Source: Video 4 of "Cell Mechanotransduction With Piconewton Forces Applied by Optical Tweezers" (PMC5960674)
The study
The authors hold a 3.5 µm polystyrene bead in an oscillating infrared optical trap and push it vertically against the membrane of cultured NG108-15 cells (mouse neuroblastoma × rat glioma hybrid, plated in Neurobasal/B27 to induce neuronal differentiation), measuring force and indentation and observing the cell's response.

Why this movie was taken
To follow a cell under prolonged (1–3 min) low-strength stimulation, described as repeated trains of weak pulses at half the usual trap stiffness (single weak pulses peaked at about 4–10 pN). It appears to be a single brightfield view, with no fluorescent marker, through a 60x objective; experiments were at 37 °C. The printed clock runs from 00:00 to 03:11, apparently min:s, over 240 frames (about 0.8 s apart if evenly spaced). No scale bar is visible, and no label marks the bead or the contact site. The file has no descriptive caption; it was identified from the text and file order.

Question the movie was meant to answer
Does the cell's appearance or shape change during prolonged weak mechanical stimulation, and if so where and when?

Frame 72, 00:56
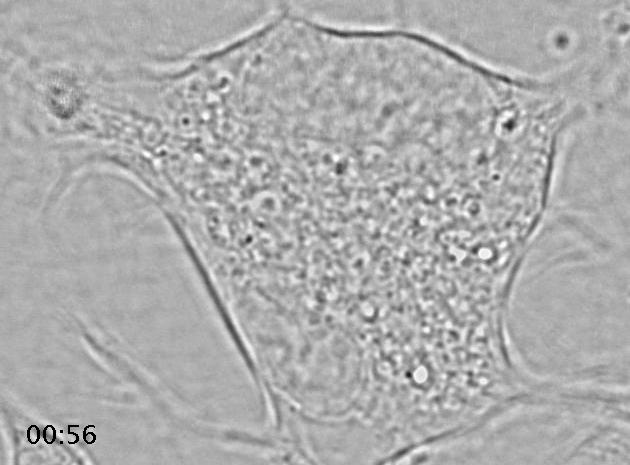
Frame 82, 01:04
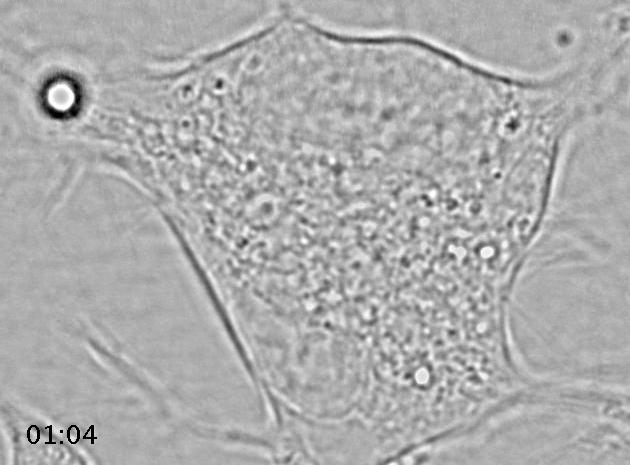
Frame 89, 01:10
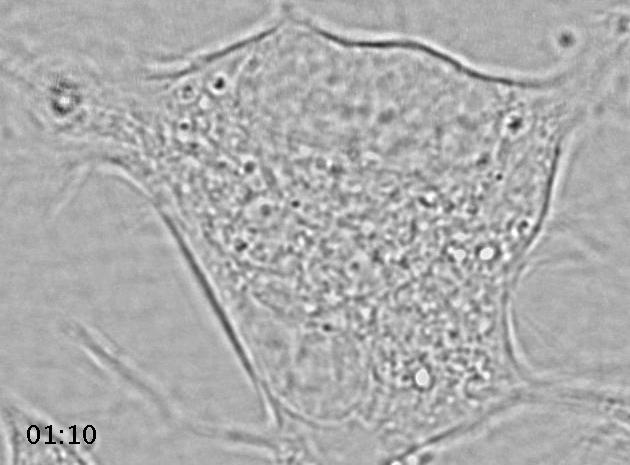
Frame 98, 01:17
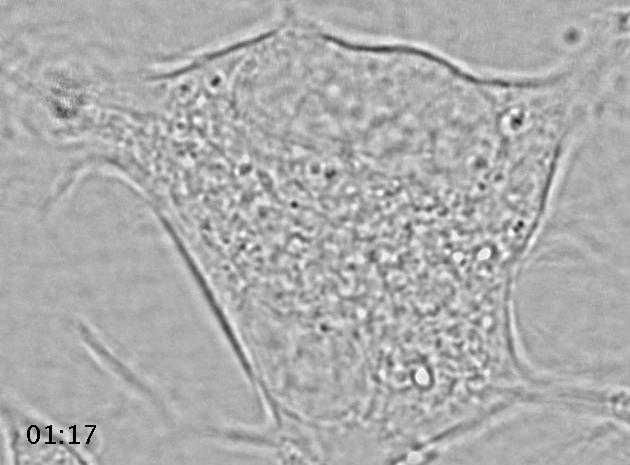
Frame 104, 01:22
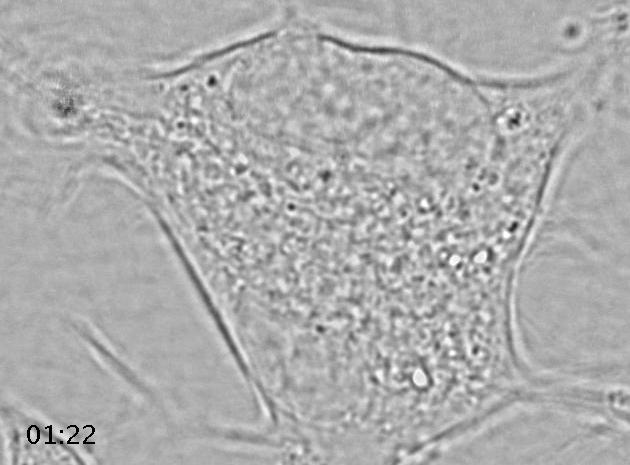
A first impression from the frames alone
Micrometre-scale sway of the whole cell body that reverses within about 90 s. Seen: from about 00:54 the dome sinks. Nucleus, granules and opposite margins then shift together by roughly 2 µm (bead-scaled), peak near 01:35-01:41 and largely return by 02:19, while most corners hold. Knowledge: the notes cite spontaneous nuclear movement in glioma cells at about 30 µm/h, far slower. Inference: an asymmetric contraction and relaxation of the cortex between fixed adhesions. The movie has no unstimulated control, so a cumulative bead response and spontaneous contractility are both open.

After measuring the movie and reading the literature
Anchored cell body sways sideways and returns
In one cultured nerve-like cell pressed at one end by a bead, the nucleus and surrounding cytoplasm slid about 2.5 micrometres toward the bead end and mostly back within about 75 seconds while another cell in view hardly moved; the cause was not tested.

This is one event in one cell. No test of its cause could be run: the movie has no unstimulated cell, no shape record for laser alone, and no actin, myosin, calcium or traction signal.

The cell hangs between several corners with a trapped bead over its upper left process. For 45 s it is nearly still. The margin above the nucleus then sinks 21-28 px, and from about 66 s the nucleus and granular cytoplasm slide left while the left margin bulges. Of 143 interior patches, 135 move left over frames 69-125 and 136 move right over 125-176. The nucleus reaches about 30 px left, roughly 2.7 µm, and is within 3 px of its start in x by frame 193.

Drift is excluded, on a corrected control. My first reference was blank background that matches itself through a fixed image pattern. A textured piece of another cell moves 3 px or less, and the same test recovers imposed drifts in 4 of 4 trials.

The first reader's wording needs narrowing. The margins move in sequence, the lower right margin barely joins in, the return is incomplete in y and at the left edge, and the bottom edge shifts 20-31 px without returning.

During the sway the interior translates with area strain near zero. With the dome moving first, a one-sided tightening that then relaxes is the simplest reading, but relaxation of the other side or slip at the bottom would look similar. This part is inference.

The bead link is unproven. Across 12 bead excursions nuclear velocity shows no locked step (p=0.76), in a test that detects injected steps of 0.2 px/s and misses 0.1. The fastest shift falls in the longest pause. A cumulative or delayed response remains open, as do spontaneous contractility and laser effects. The only other cell movie shows 1.4 px or less, but with a different cell and protocol.

The authors say this cell 'shrank, retracting the compartment'. They report no reversal in the passages read, and none of the seven figures plots this movie. For the soma, 'shrank' is a poor summary; the stimulated process was not measured.

The nearest opened paper, PMC5477492, shows micrometre flows that reverse when local RhoA activation stops. What is left as new is a single, faster, whole-soma example without imposed activation: a new case of a known kind.

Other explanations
Trigger:
1. Spontaneous contractility: about 50%. For: no pulse-lock in 12 excursions, first-moving dome is far from the bead. Against: no unstimulated cell to compare.
2. Delayed or cumulative response to the bead: about 35%. For: the paper reports calcium rises after weak pulses (Fig. 6H). Against: one event, no time-lock.
3. Laser heating or photodamage: about 10%. The paper's laser control measured calcium, not shape (Fig. 3A).
Mechanics:
4. Relaxation of the opposite (left) side: about 25%; same displacement map.
5. Slip of an adhesion or a shift of the touching bottom neighbour: about 20%. For: bottom edge moves 20-31 px and does not return. Against: the soma does return, and onset is gradual over about 20 s.
6. Bead dragging the soma directly: under 5%; bead position varies by only about 2 px, no pulse-lock.
7. Stage drift: excluded. Focus change: under 5%; would not carry 135 of 143 patches left and 136 back.

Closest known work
PMC5477492 (nearest, opened in passages): local RhoA activation draws actomyosin flow that reverses when activation stops; fibre marks move about 3 µm, relax to about 1 µm. Same: size and reversal. Differs: light-imposed, 15 min phases, stress-fibre marks. Left as new: a whole-soma translation and return in about 75 s, in one cell, without imposed activation.
PMC5960674 (source, opened in passages): same movie; reports shrinkage/retraction, no sway.
PMC5309899 (opened in passages): reversible optogenetic contraction and relaxation. Differs: imposed, MDCK monolayers.
PMC3972233 (opened in passages): nucleus (C6) or whole cell (U87) oscillates on line patterns, population medians 29-50 µm/h. Differs: peak here about 350 µm/h (a peak against medians, so only roughly comparable); filmed every 5 min.
PMC7710677 (opened in passages): spontaneous mechanosensitive contraction pulses. Differs: local cortex signals.
PMC4549648 (abstract only): tweezers-delivered Sema3A and RhoA in growth cones; chemical cue.

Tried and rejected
Withdrawn: the 'neighbour outline within 1 px' control (blank background with a fixed pattern); the BL_corner track (printed clock); the streak track (changes shape); the first pulse test (missed its own injected steps); a synthetic drift test in a check (failed because the added pattern contained the unshifted cell; rebuilt correctly).
Against my reading: summed velocities for reference areas drifted up to 18 px (LL) and 15 px (right) by the end; chained tracks of weak or changing texture accumulate error, so drift rests on direct matches. In a check summed area strain fell from 4.0% to 2.2% during the leftward phase and rose to 8% later; the direct regional fit gives -0.4%, so a slight compression is not ruled out. Small vacuoles were ambiguous over long gaps. Right junction bundle gave (-10,-3) px at frame 125 with a nearly equal second peak (0.70 v 0.69), so it is uninformative.

